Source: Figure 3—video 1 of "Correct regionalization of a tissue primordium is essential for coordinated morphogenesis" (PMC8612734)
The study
The authors film the salivary gland placode, a flat patch of embryonic epithelium from which the secretory gland tube forms. They segment and track the cells and compare control embryos with mutants of the transcription factor Huckebein (hkb).

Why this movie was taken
It is one of two long control movies used for strain rate analysis, which splits tissue deformation into cell shape change and cell rearrangement. Genotype sqh[AX3];;sqhGFP, UbiRFP. Left panel: cell membranes (Ubi-RFP-CAAX). Right panel: myosin II (Sqh-GFP, tagged regulatory light chain) in the same field. Both are shown in inverted grey, so darker means more signal. Images are projections of confocal z-stacks; in the paper's figures anterior is left and dorsal is up, probably also here. The printed clock appears to be minutes:seconds, from -16:46 to 85:08, with time zero set by the authors at a developmental landmark; about 1.3 min per distinct frame (estimated). Scale bar 20 µm. The placode is not outlined or labelled in the frames shown.

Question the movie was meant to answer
In a control embryo, how do cell shapes, cell arrangement and myosin II distribution in the placode change over time, and where?

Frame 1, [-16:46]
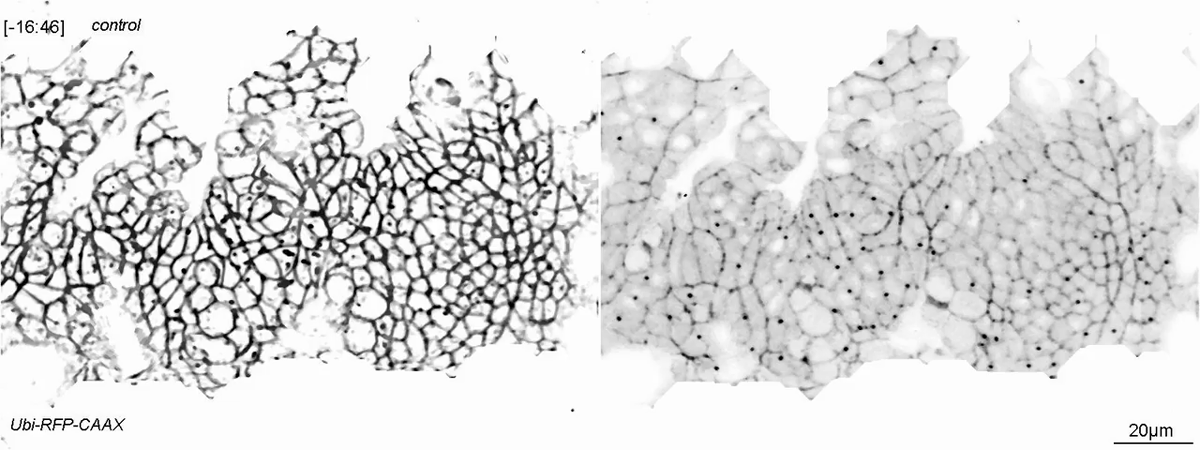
The salivary gland placode is an epithelial patch of roughly a hundred cells on each side of the ventral midline, which have stopped dividing and will fold inward to form a secretory tube. Work in other embryos shows how: cells near the dorsal-posterior corner constrict their apices first and make a pit, while cells farther away elongate and exchange neighbours to feed it. Myosin II drives both, as a pulsing apicomedial network that shrinks apices and as junctional pools that shorten contacts or form a cable around the placode. Because Sqh-GFP replaces the missing endogenous light chain in sqh[AX3], it reports essentially the working motor. This control sets the normal pattern against which hkb mutants are compared.

At -16:46 the tissue appears not to have started invaginating. The placode is probably the compact field of small cells toward the posterior, where membranes form a continuous polygonal mesh with no pit or obvious focus of constriction. Myosin is mostly weak and junctional there, without a strong medial network, but it lines up along joined junctions running dorsoventrally near the posterior side, suggesting tension at a boundary. Large, rounded cells outside this field are possibly in mitosis, and scattered myosin dots are probably midbody remnants of earlier divisions.

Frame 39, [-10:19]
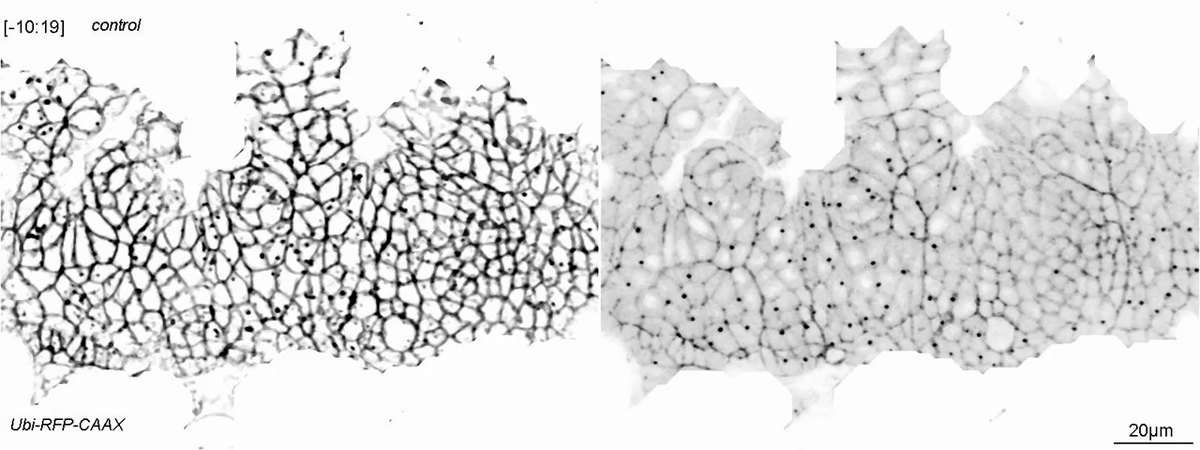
The placode still seems to be preparing rather than folding: its cells form a continuous mesh with no pit, and myosin II remains mainly junctional, with no sustained medial network strong enough to signal coordinated apical constriction. Tension is probably becoming organised at its edge first. Near the dorsal-posterior corner, myosin now joins neighbouring junctions into an oblique line that meets the dorsoventral lines noted earlier. This line was already clear by -12:54 and persists, so it is more than flicker. It could be part of the cable around the placode, or a compartment or segment boundary, since both recruit junctional myosin. Earlier work describes such a cable forming when a new dorsal segment joins existing parasegmental lines [PMC3562440].

Outside the compact field, cells keep dividing. One large, rounded cell at its anterior-ventral margin becomes an ellipse at -14:11, is two cells by -12:54, and is split by a thick contact by -11:36, while another rounds up beside it by -10:19. Myosin dots, probably midbodies, remain abundant anteriorly. They are sparse inside the compact field, which fits a placode that has already left the cell cycle and supports its earlier identification.

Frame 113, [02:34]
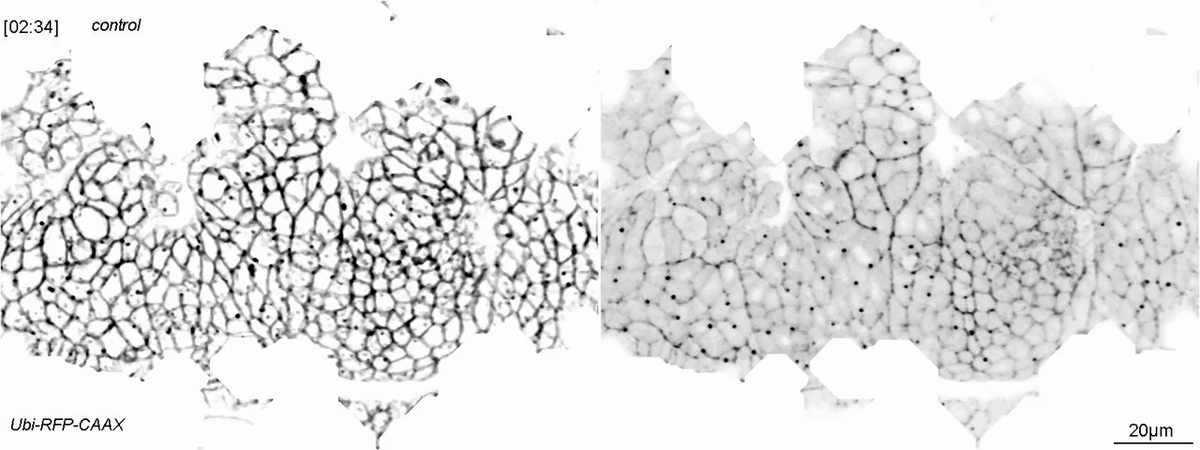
The placode now appears to move from preparation to apical constriction, starting near its dorsal-posterior corner. From about -6:27, myosin II gathers in a patch of cells beside the meeting point of the oblique and dorsoventral lines, and by 02:34 it forms a dense, irregular meshwork there, while cells farther anterior and ventral keep mainly junctional myosin. The patch holds its density and spreads anteriorly, so it probably includes a medial network contracting these small, crowded apices, although tiny apices also pack junctional myosin close together.

Just posterior to the patch, membrane signal starts fading around -3:52 and becomes a dorsoventrally elongated gap by 02:34. The surface is probably dipping out of the projected layer rather than tearing. This could be the first pit, or a groove at the segment boundary that the dorsoventral line marks; its elongation leaves both open.

Along the anterior-ventral side of the placode, myosin strengthens in joined junctions from about -1:16, so a second line of tension is probably forming opposite the pit. Rounded cells are still present anterior to the placode, so division continues outside it.

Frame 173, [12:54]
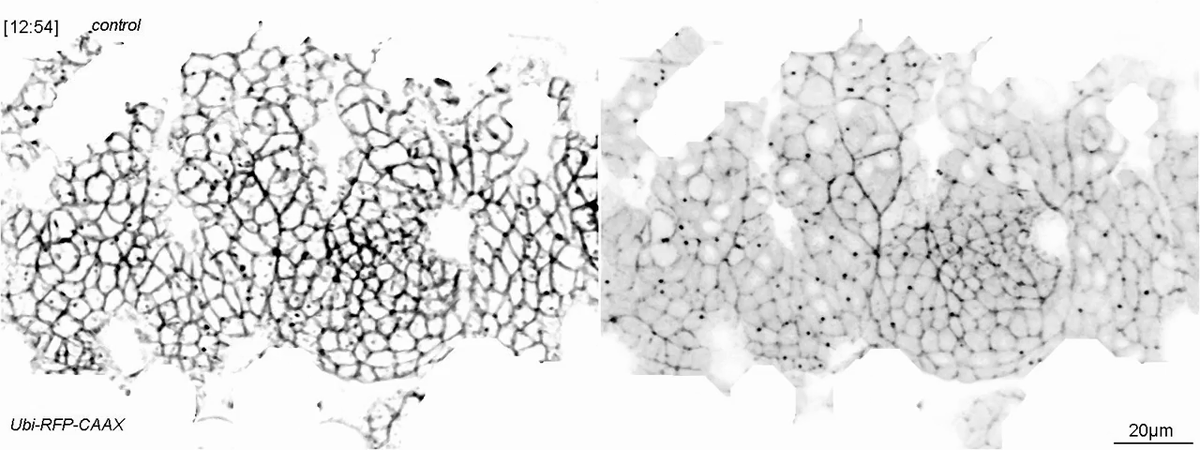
The placode is now probably invaginating at its dorsal-posterior corner, and apical constriction is spreading away from that point. The elongated gap becomes a rounded opening by about 05:09 and by 12:54 is roughly 10 µm across. It sits at the junction of the oblique and dorsoventral myosin lines. This compact shape and position favour a pit over the segmental groove I left open, though the empty centre only shows that the surface has left the projected layer; cells inside cannot be followed.

Myosin II no longer concentrates only beside the opening. By 10:19 to 12:54, small, crowded apices with strong myosin extend several cell rows anteriorly, while ventral cells remain larger with mainly junctional myosin. Some of the first constricted cells have possibly moved inside, recruiting neighbours behind them. Myosin also follows a curved line around the posterior-ventral rim, possibly part of the placode cable.

The epidermis divides right up to the placode border. Two cells just dorsal to the oblique line swell into large rounded cells by 10:19 to 11:36, and both are pinched in the middle by 12:54, while round cells also keep appearing far anteriorly. None of the crowded placode apices does this, which fits tissue that has left the cell cycle.

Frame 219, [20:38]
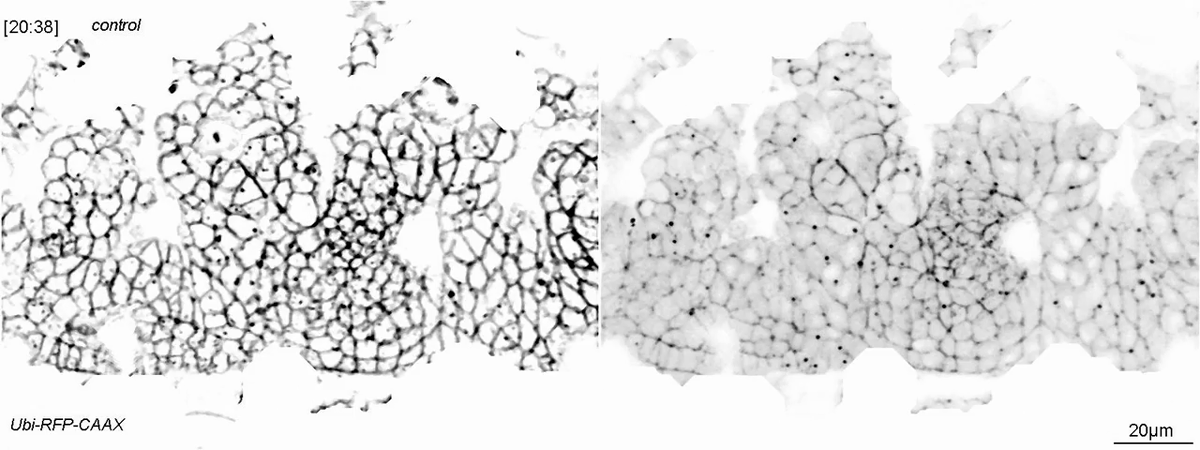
The placode keeps feeding cells into the pit mainly from its anterior side. The opening reaches about 17 µm dorsoventrally and about 11 µm across by 20:38, changing gradually and with fluctuation. Its posterior lip has become fairly straight, bordered by larger cells with weak myosin, whereas the anterior lip meets crowded, small apices. This asymmetry suggests that the posterior edge lies at or near a placode boundary, while constricting cells approach from within the placode. No individual cell can be followed inward here, so internalisation remains an inference.

Myosin II persists as an irregular meshwork several rows deep in front of the pit, its strongest patches shifting between frames, consistent with pulsing networks. Ventral placode cells keep larger apices and junctional myosin, so the constriction gradient is maintained rather than becoming uniform.

The straight myosin line near the placode's anterior edge weakens from about 18:03, suggesting local tension is being reorganised. A second gap farther posterior and dorsal is probably a segmental groove.

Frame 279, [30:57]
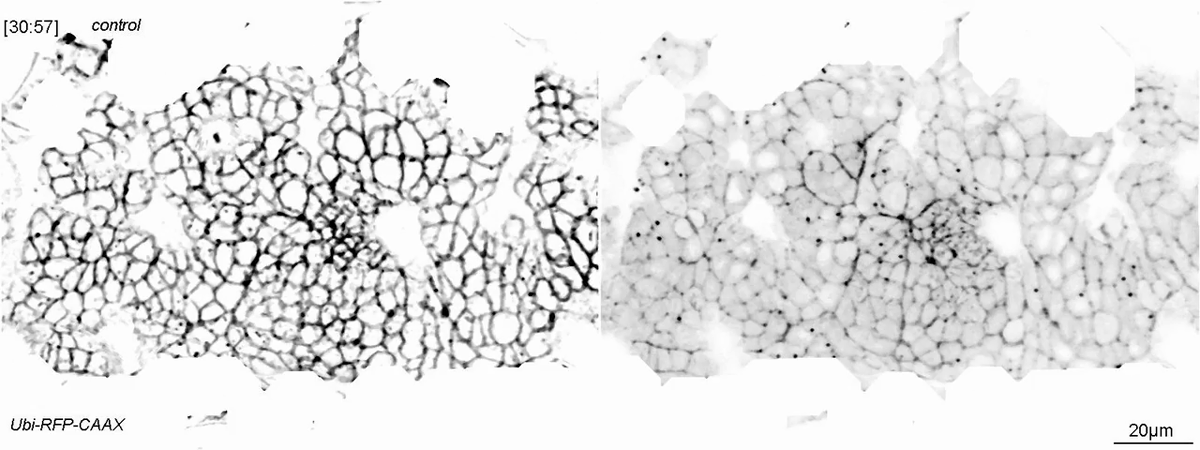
The placode probably keeps invaginating with the pit's mouth at a near-steady size. The opening fluctuates but ends at roughly 13–14 µm in both directions, rounder than before with a tapered ventral end. Cells entering from in front may balance shrinkage around its rim, although entry itself remains hidden.

Constriction still hugs the anterior lip. Myosin II condenses there from a broad meshwork into denser patches and strands among tiny apices, while the ventral cells remain larger and mainly junctional. The contractile zone has therefore not swept across the placode; fresh cells could be replacing internalised ones, or the same cells could still be constricting.

Along the dorsal-anterior margin, myosin now links junctions into a line reaching the constricted patch, and a dorsoventral anterior line is visible again from about 25:48. The weakening I noted earlier was thus temporary, consistent with a fluctuating boundary cable. From about 27:05, cells round up posterior to the pit, and epidermal cells along its dorsal lip enlarge into big, myosin-poor cells by 30:57. Both groups are probably approaching mitosis outside the placode.

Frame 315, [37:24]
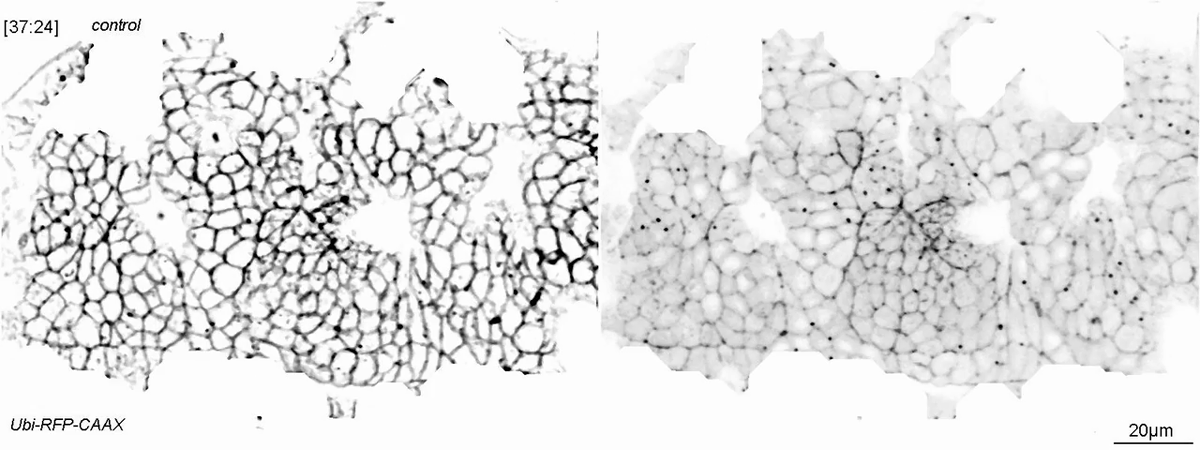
The pit probably deepens or broadens on its anterior side as constricted cells tip inward. Its mouth first enlarges in both directions, to roughly 15 by 20 µm at 33:31 counting its tapered ventral end, then shortens dorsoventrally and ends about 17 µm long anteroposteriorly. The near-steady size I described has thus given way to anterior extension. The crowded apices still mark this lip, but the visible zone is narrower. By 37:24, membranes and myosin II strands there fan from the dorsal-anterior placode toward the opening, suggesting that tension or stretch is directed into the pit. Entry remains inferred, because part of the surface could simply have sunk below the projected layer.

Myosin II in the ventral placode remains mainly junctional around larger apices. Ventral to the pit, narrow cells stay elongated dorsoventrally beside a myosin-lined boundary, perhaps where the posterior placode edge is under tension.

The epidermis around the pit is dividing. Cells along the dorsal lip stay large and pale through 36:06, while smaller cells begin to appear among them by 37:24, and behind the placode a large round cell gives way to smaller cells by about 33:32.

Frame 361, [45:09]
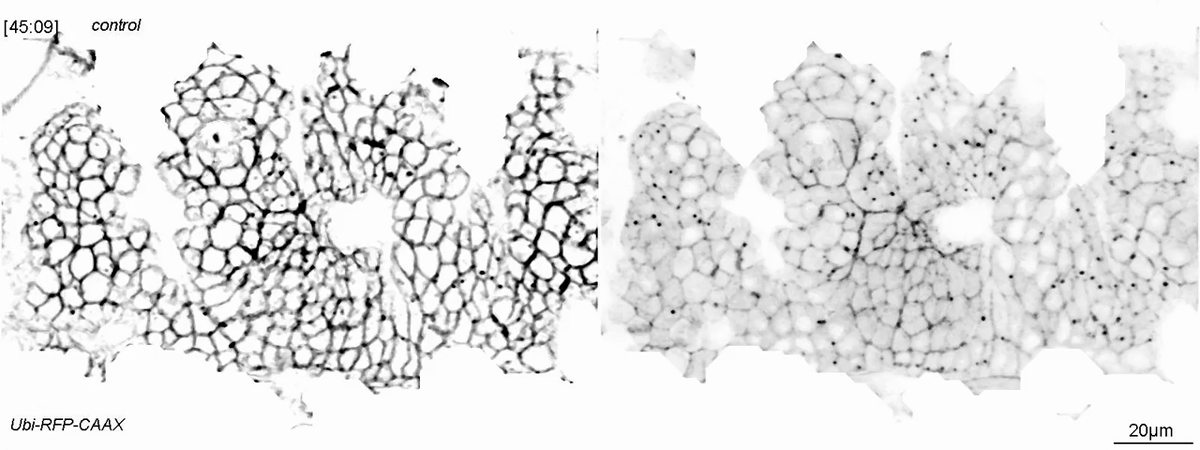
The pit probably continues to draw in placode cells from its anterior side. The crowded, myosin-rich zone between the dorsal-anterior focus and the opening shortens from about 12 µm to 5–6 µm, while the mouth fluctuates and ends about 15–17 µm long anteroposteriorly and 13 µm dorsoventrally. Cells entering over this lip would shorten the zone without enlarging the mouth, but further apical shrinkage or sinking below the projected layer could contribute.

The fan of myosin II strands compacts into junctional lines converging beside the pit. Ventral cells remain larger, but their junctions now form clearer rows leading toward that focus and arcs crossing them, suggesting that the pull reaches across the placode. Cell exchange could align them too, though no exchange can be followed here. The line around the dorsal and anterior margin stays continuous, which strengthens the boundary-cable reading.

The epidermis dorsal to the mouth divides as a group. Its large, rounded cells give way by 42:33 to 45:09 to many small ones with thick new contacts and scattered myosin dots, and typical apical outlines fall from about 31 to 19 µm². The small apices there therefore come largely from division, not from the placode's constriction.

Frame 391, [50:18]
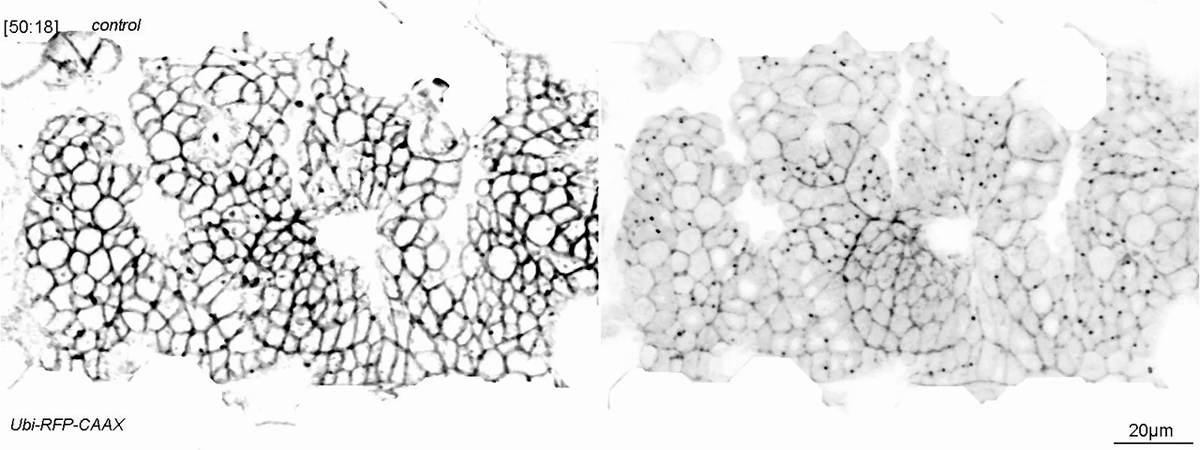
The placode now appears to be bringing its ventral cells into the contractile programme. Myosin II darkens between 47:43 and 50:18 in the rows anterior and ventral to the pit, where apices look smaller and more crowded, so the ventral field is no longer simply large and junctional as I described. The signal still looks largely junctional, so contact shortening and cell exchange could contribute alongside apical constriction.

Myosin-lined junctions curve along the placode's anterior margin, join the focus beside the pit, and continue ventrally into an arc beneath the last placode rows. They outline an exposed field roughly 35 µm across, making the boundary cable more convincing. The mouth narrows to roughly 13 by 10 µm, which suggests that its rim is tightening, perhaps as the cable closes around it. From its ventral end a thin strip of lost membrane signal extends along the posterior edge, probably a groove where the surface dips.

Dorsal to the mouth, narrow cells point toward it, as if stretched by the pull; many are probably daughters of the cells that divided there. Farther posterior, rounded cells indicate continuing division outside the placode.

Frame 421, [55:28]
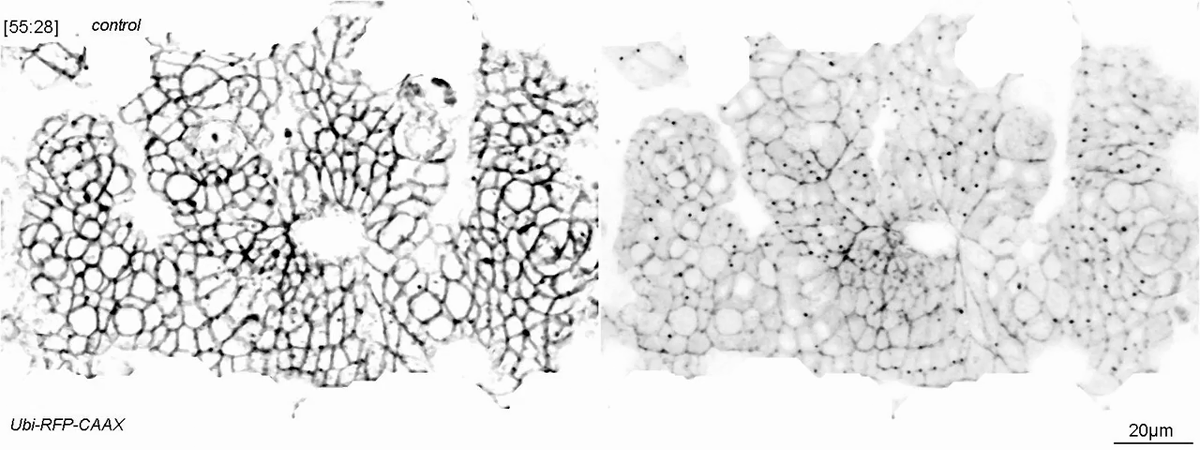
The placode keeps pulling tissue toward the pit, and the ventral recruitment noted earlier persists. Myosin II stays enriched in the small, crowded apices anterior and ventral to the mouth. By 55:28, however, the smooth anterior arc, still sharp at 51:36, has become patchier, giving way to knots and short strands close to the opening. The cable may be losing tension locally as its junctions shorten and rearrange, or cycling as it did earlier.

The mouth keeps tightening slowly. In the myosin layer it holds its anteroposterior length of about 11 µm but flattens from roughly 9 to 7 µm dorsoventrally, losing about a fifth of its area without closing. Narrow cells dorsal to it form a clearer fan aimed at the opening, and elongated contacts converge on its ventral-posterior corner, as expected if the pit pulls on its surroundings. The strip of lost membrane signal along the posterior edge largely disappears, so it was probably a transient dip rather than a deepening groove.

Behind the pit, cells round up by 52:53–54:10; one is elongated by 55:28, possibly dividing outside the placode.

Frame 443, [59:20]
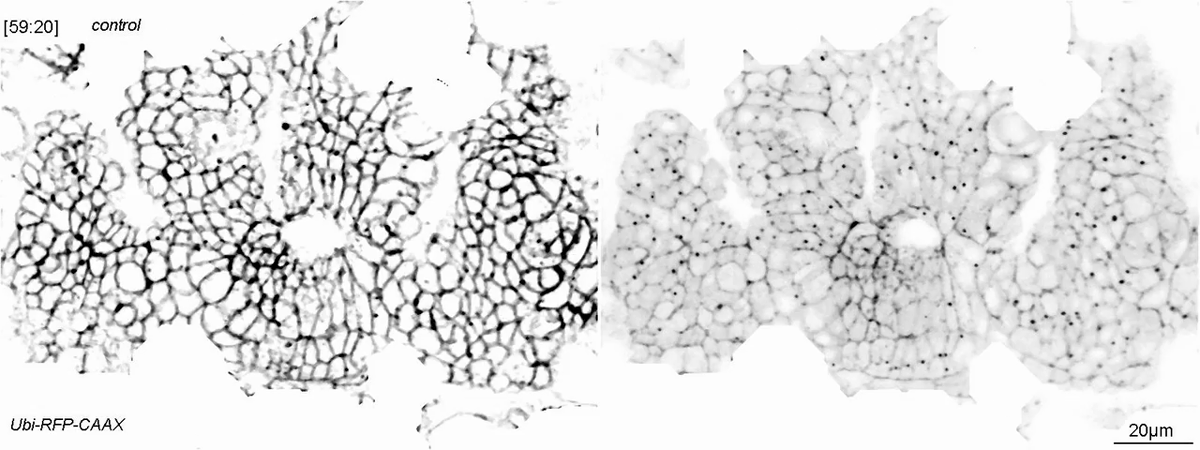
The placode keeps drawing its surface toward the pit while the mouth becomes shorter and rounder. The opening loses roughly 2 µm anteroposteriorly, mostly by 59:20, and continues the slow loss of area seen since about 45:09; this could be rim contraction or cells advancing over the lip.

Myosin II, knotted and patchy at 55:28, resolves by 58:03–59:20 into a curved junctional line around a compact cluster of small apices just anterior to the mouth. The supracellular contractile line is probably re-forming around fewer exposed cells, though it could be an internal arc rather than the placode-edge cable. Ventral cells, still myosin-rich, now look narrower and run in rows toward the mouth, joining the dorsal fan. Such radial alignment suggests pull from the pit, with cell exchange possibly helping, but no exchange can be followed.

Posterior to the placode, one large round cell gives way to two smaller ones by 56:45, and its neighbour to smaller cells by 59:20, consistent with division there.

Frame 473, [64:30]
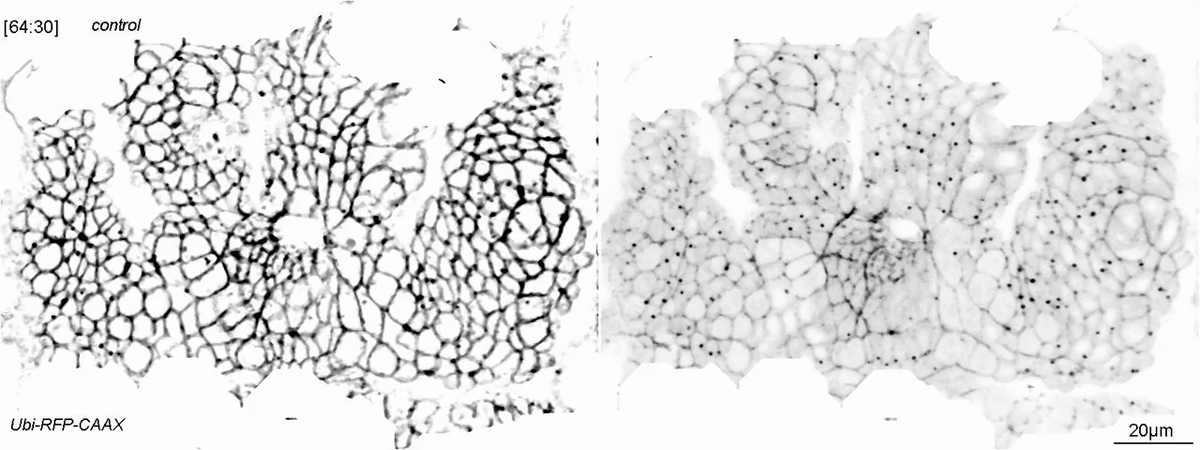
The placode now concentrates contraction in its shrinking exposed surface while the pit mouth tightens. The opening narrows over successive frames from about 15 by 11 µm to roughly 10–13 by 7–10 µm, the smallest since it became well established. Rim contraction or cells crowding over the lip could both do this, and given the earlier fluctuations it may not yet mean closure.

Myosin II spreads from the compact arc beside the mouth into a dense meshwork ventral and anterior to it by 60:37–61:55, and persists. By 64:30 some signal there appears to cross apices, so ventral cells probably now constrict medially as well as junctionally. Stronger strands still run from the dorsal-anterior focus down the anterior margin, consistent with a cable reorganising around fewer exposed cells.

Large, myosin-poor cells now lie close against both anterior and posterior margins, suggesting that surrounding epidermis spreads or is drawn in as the placode surface contracts. Some could instead be enlarged by mitotic rounding.

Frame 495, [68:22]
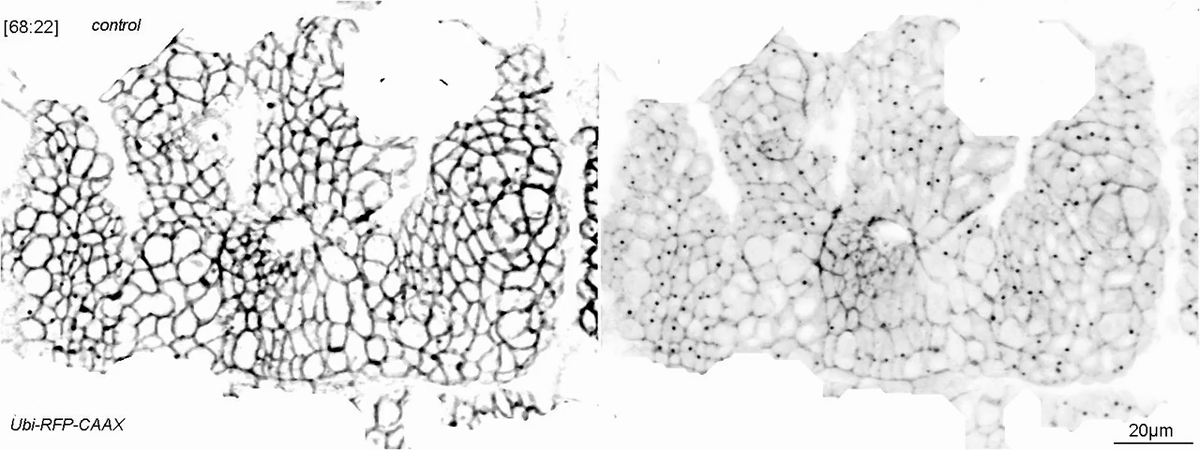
The placode now seems to focus contraction on a compact group just anterior to the mouth, bounded by a supracellular myosin arc. The irregular myosin II meshwork at 64:30 has resolved by 67:04–68:22 into outlines of small, crowded apices, enclosed anteriorly by a smooth line curving ventrally from the dorsal-anterior focus. This suggests the cable is re-forming around the remaining exposed cells. A second, thick myosin arc lines the dorsal lip from 65:46. The mouth stays near 11–13 by 6–10 µm, so tightening has paused.

Directly ventral to the mouth, cells have narrow, elongated apices with few myosin strands, and their junctions are fainter than in the anterior cluster. Diffuse apical myosin there is nevertheless about twice that in the epidermis just behind the placode, and a ventral myosin line still encloses them. They are probably placode cells being stretched toward the pit while remaining weakly contractile, perhaps with cell exchange.

Posterior to the mouth, myosin lines up obliquely toward the segmental gap by 68:22, possibly marking tension between the two folds or a groove edge. Anterior to the placode, large angular cells give way to rounder ones, perhaps through continuing mitosis.

